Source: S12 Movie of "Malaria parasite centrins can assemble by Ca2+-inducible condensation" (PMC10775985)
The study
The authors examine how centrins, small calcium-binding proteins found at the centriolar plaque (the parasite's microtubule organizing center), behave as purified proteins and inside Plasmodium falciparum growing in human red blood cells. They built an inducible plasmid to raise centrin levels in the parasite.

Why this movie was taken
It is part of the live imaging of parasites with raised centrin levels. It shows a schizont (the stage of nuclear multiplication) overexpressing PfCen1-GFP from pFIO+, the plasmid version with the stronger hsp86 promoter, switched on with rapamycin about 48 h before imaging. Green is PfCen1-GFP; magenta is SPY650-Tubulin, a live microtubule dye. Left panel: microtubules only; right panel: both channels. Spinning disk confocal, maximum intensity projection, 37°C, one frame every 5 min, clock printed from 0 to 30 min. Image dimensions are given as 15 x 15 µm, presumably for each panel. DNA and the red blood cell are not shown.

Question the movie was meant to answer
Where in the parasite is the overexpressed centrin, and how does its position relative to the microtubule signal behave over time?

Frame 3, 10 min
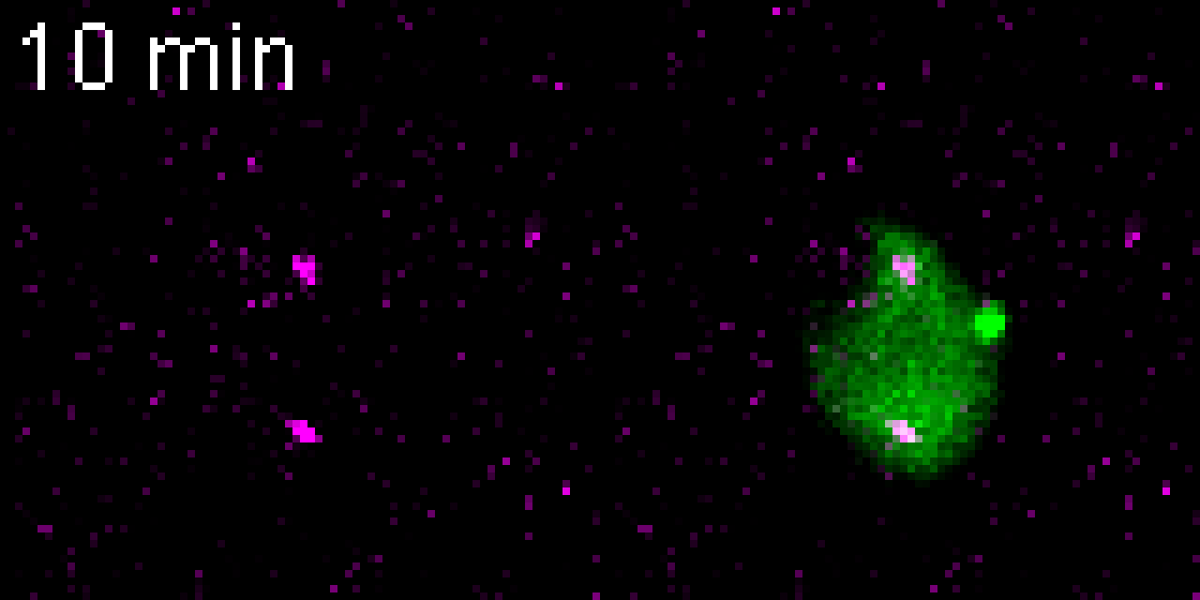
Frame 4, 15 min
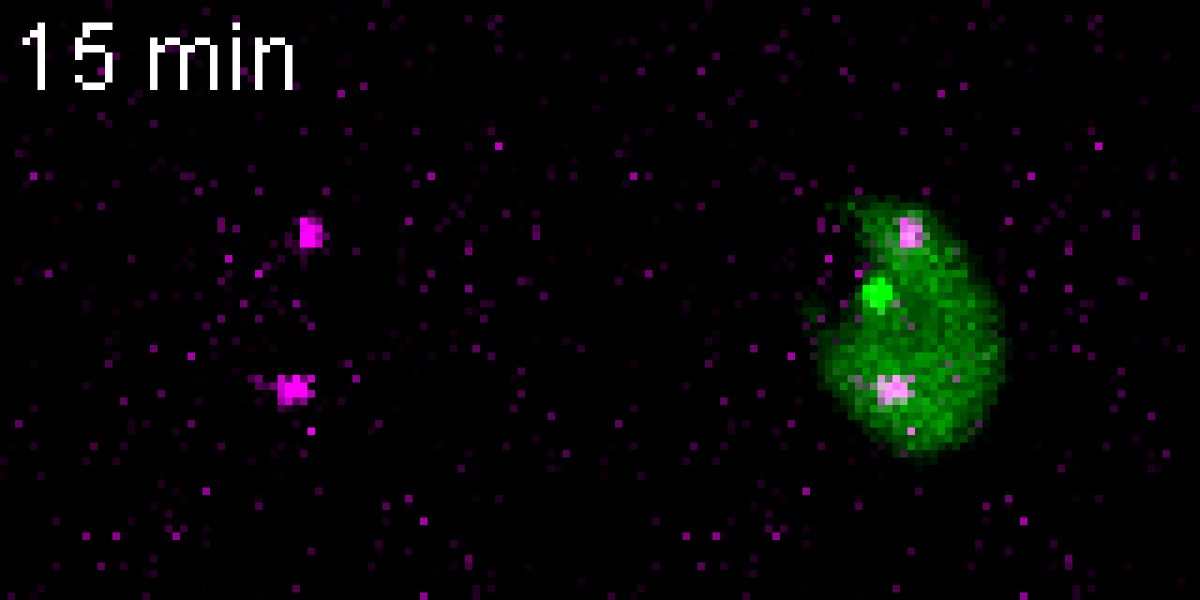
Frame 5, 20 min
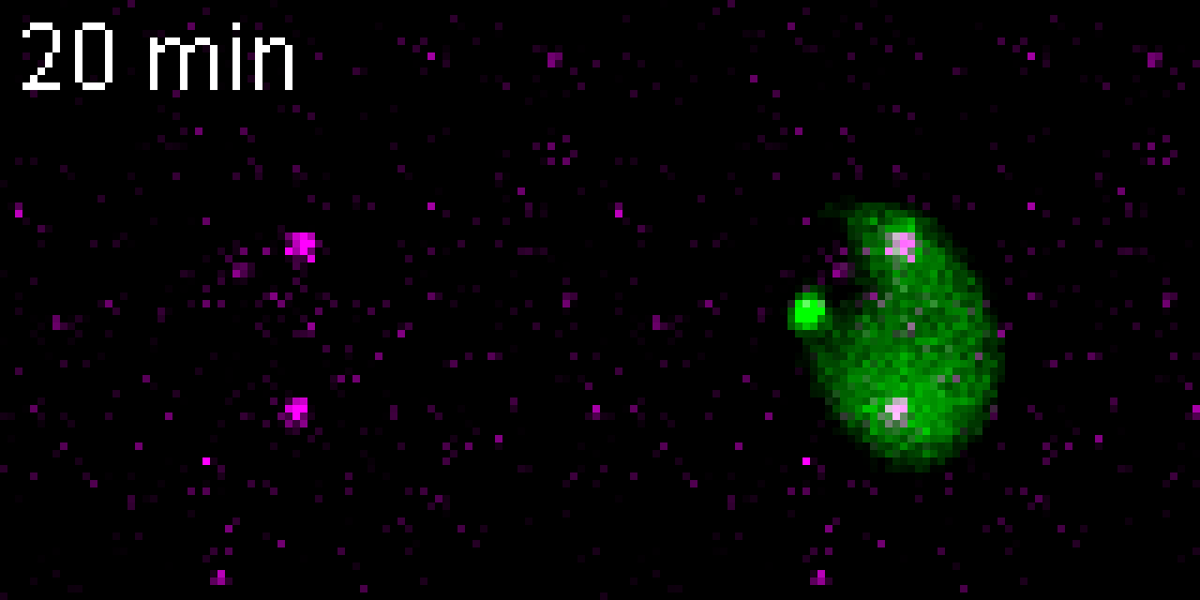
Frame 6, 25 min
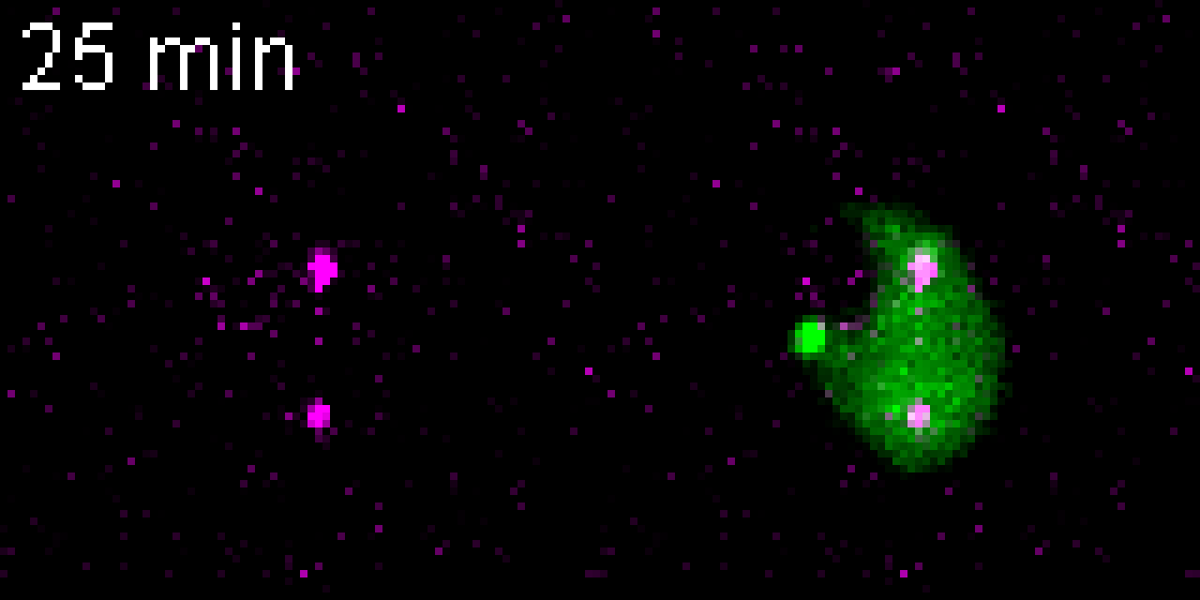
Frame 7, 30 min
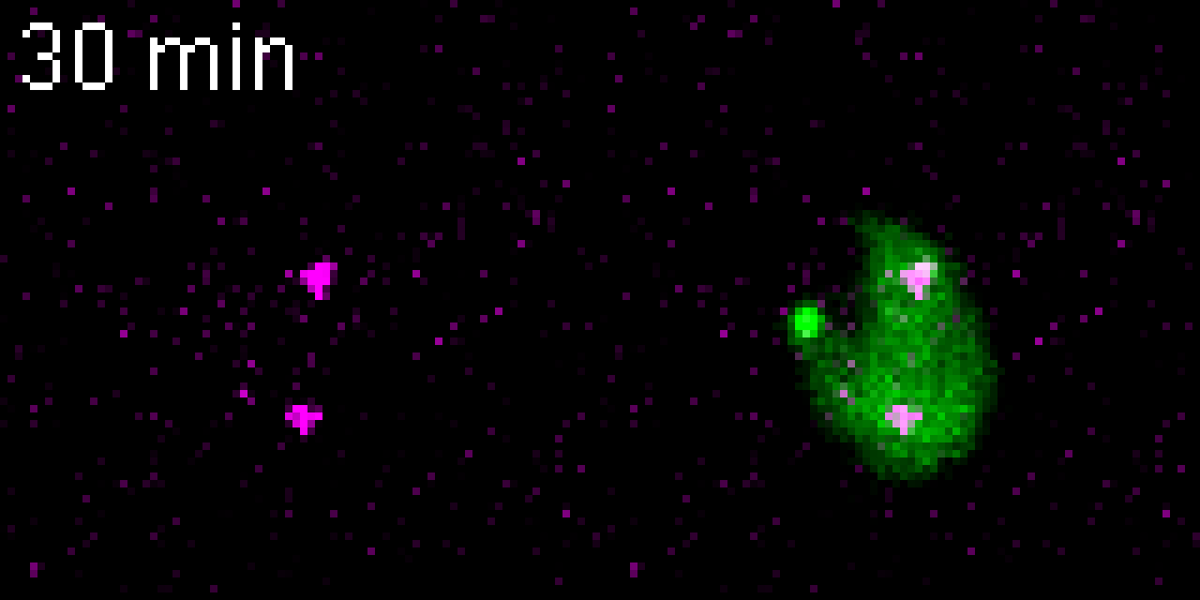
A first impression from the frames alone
After leaving the pole, the assembly crosses the cell at a nearly fixed latitude, suggesting motion around the girth or parasite rotation rather than free wandering. In the frames, the assembly's position along the line between the two microtubule foci stays at roughly one third to just under one half of the way from the focus nearer the notch, from 10 to 30 min. Its sideways offset meanwhile swings from about 2 µm on one flank, to slightly past the axis at 15 min, to about 2.3 µm or more on the other flank, then stops. Equal and opposite offsets with a near-central frame between them resemble the projection of a half turn around the long axis over about 10 min. Free diffusion should also scatter the body along the axis. Either the parasite rolled about its long axis, or the body travelled around the circumference along the periphery or around an organelle. An indentation on the same side before and after argues against a full rigid roll, but the notch is weak at 5 and 10 min and deep from 15 min, so a partial roll is more plausible than the notes allowed. The 5 to 10 min move away from the pole is not explained by such a roll. The positions are my rough estimates from the frames; the mechanism is inference.

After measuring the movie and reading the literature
Loose centrin blob hops, then parks at notch
In one malaria parasite a bright centrin blob that has left a spindle pole shows up on one flank, then on the wall of a notch in the opposite flank, and then stays on the notch's lip; its seemingly fixed level rests on three positions, and a second parasite shows similar hopping and parking without the cell turning over.

What cannot be tested comes first: there are no z-stacks, transmitted-light images or vacuole marker with this movie, and frames are 5 min apart. Depth, the identity of the notch and the force behind the motion stay open.

When malaria parasites make too much centrin, bright bodies form, often at the spindle pole, and come loose. The authors report that and use this movie to show it. The first reader proposed that the loose body then circles at a fixed latitude or that the parasite rolls.

The reader's positions are right. From 10 to 30 min the body lies 0.33-0.48 of the way between the two microtubule foci while its sideways offset goes from +2.2 to -0.65 and then to between -2.35 and -2.8 µm. But the last three frames are one stay, leaving three positions in one cell. Random positions match that 1-3% of the time before allowing for the choice of window and axis, and the spread doubles when measured from the cell centre.

The half-turn does not fit. At 15 min the body is near the line joining the foci, but relative to the outline it is on the notch wall, not at mid-width. The notch keeps its side in 7 of 7 frames. It does deepen in outline, which favours a partial roll, but the outline of the second cell fluctuates as much, so that rival is weakened, not excluded.

S11, the only other movie of such bodies, adds one cell. Its bright body scatters equally along and across the cell (0.97 and 1.19 µm), the reader's own refuting result. It hops 3.31 µm between the notch's lips in one step with the outline unchanged, then stays about 150 min. Before that stay it was within 2.5 µm of the notch in 17 of 18 measured frames, where the rim as a whole predicts about a third.

Several results limit this. Those frames are few independent stays; the notch estimate may be drawn toward the body; no bright body was measurable in 16 of 34 frames; and later bodies lie all round the rim. In S12, 3 of 7 frames are far from the notch. One body could also have been replaced by another.

So in 2 of 2 cells a loose centrin body moves microns within minutes and rests beside the notch; capture by a vacuole is untested. The paper pictures such bodies (Fig 5D) but I found no account of their path. Hop-and-trap motion is known for viral particles on much smaller scales (PMC7326962). What is left as new is small: where these bodies come to rest, in two cells.

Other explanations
1. Rigid half-turn about the long axis, about 3%: predicts the notch on the other flank; it stays (7 of 7 frames). It also leaves the 5-10 min jump unexplained. Foci move only 0.2-0.7 µm per frame from 10 min on, but foci near the axis are insensitive to a roll.
2. Partial roll or reshaping plus body movement, about 15%: for it, the outlined notch deepens (0, 0, 0.37, 0.74, 1.81, 1.55, 1.81 µm2). Against it, the same measure fluctuates by median 0.85, maximum 2.98 µm2 per frame in S11, and a partial roll cannot alone carry the body from flank to flank. Not excluded.
3. Guided travel at fixed latitude, about 5%: fits 3 positions in 1 cell; S11 scatters equally along and across, though its axis is the cell's long axis because it has one spindle then.
4. Different bodies in successive frames, about 7%: S11 bright foci vanish and appear within one or two frames. S12 has one bright focus per frame from 5 min, plus a faint second spot at 0 min. Not excluded.
Drift: positions are relative to foci and centroid, so not drift.

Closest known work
PMC10775985 (source, opened by passages): same movie and bodies; reports detachment, and Fig 5D pictures bodies at the rim. Left over: the path after detachment and the parking beside the notch, in 2 cells. 
PMC7326962 (opened, passages): viral nucleocapsids hop between traps in random directions; traps last about 1 s and hops are about 0.17 µm at 100 frames/s. Same idea of hop and stay; here hops are 3 µm or more over 5 min, stays are 10-150 min, and trap-scale motion is unresolved. 
PMC10180636 (opened, keywords): same group's centrin-binding protein; no hits on detached bodies. 
PMC12262303 (abstract opening only): ER tethering and active transport govern condensate diffusion. 
PMC3698172 (abstract opening only): excess centrin foci in human cells. 
Searches 18-20, 25, 26, 29, 30 found nothing on centrin bodies at the food vacuole; they cover titles and abstracts only.

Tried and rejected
Half-turn projection: rejected, notch keeps its side and the 15 min body is near the notch wall. Notch deepening as proof of roll: rejected as such, S11 fluctuates as much, but a partial roll remains possible. Latitude p-values: kept but discounted as post hoc. First automated S11 track missed frame 87, so its largest step (1.73 µm) was too small; re-measured as 3.31 µm. Rim fraction of 90% at normalised radius above 0.75 not used: dominated by one long stay. Weak S11 foci with steps up to 6.04 µm not used, may be different foci. S11 stays after frame 118 not used: the brightest focus switches between bodies. Thresholded notch area is 0 at 0-5 min although a dim notch is visible.

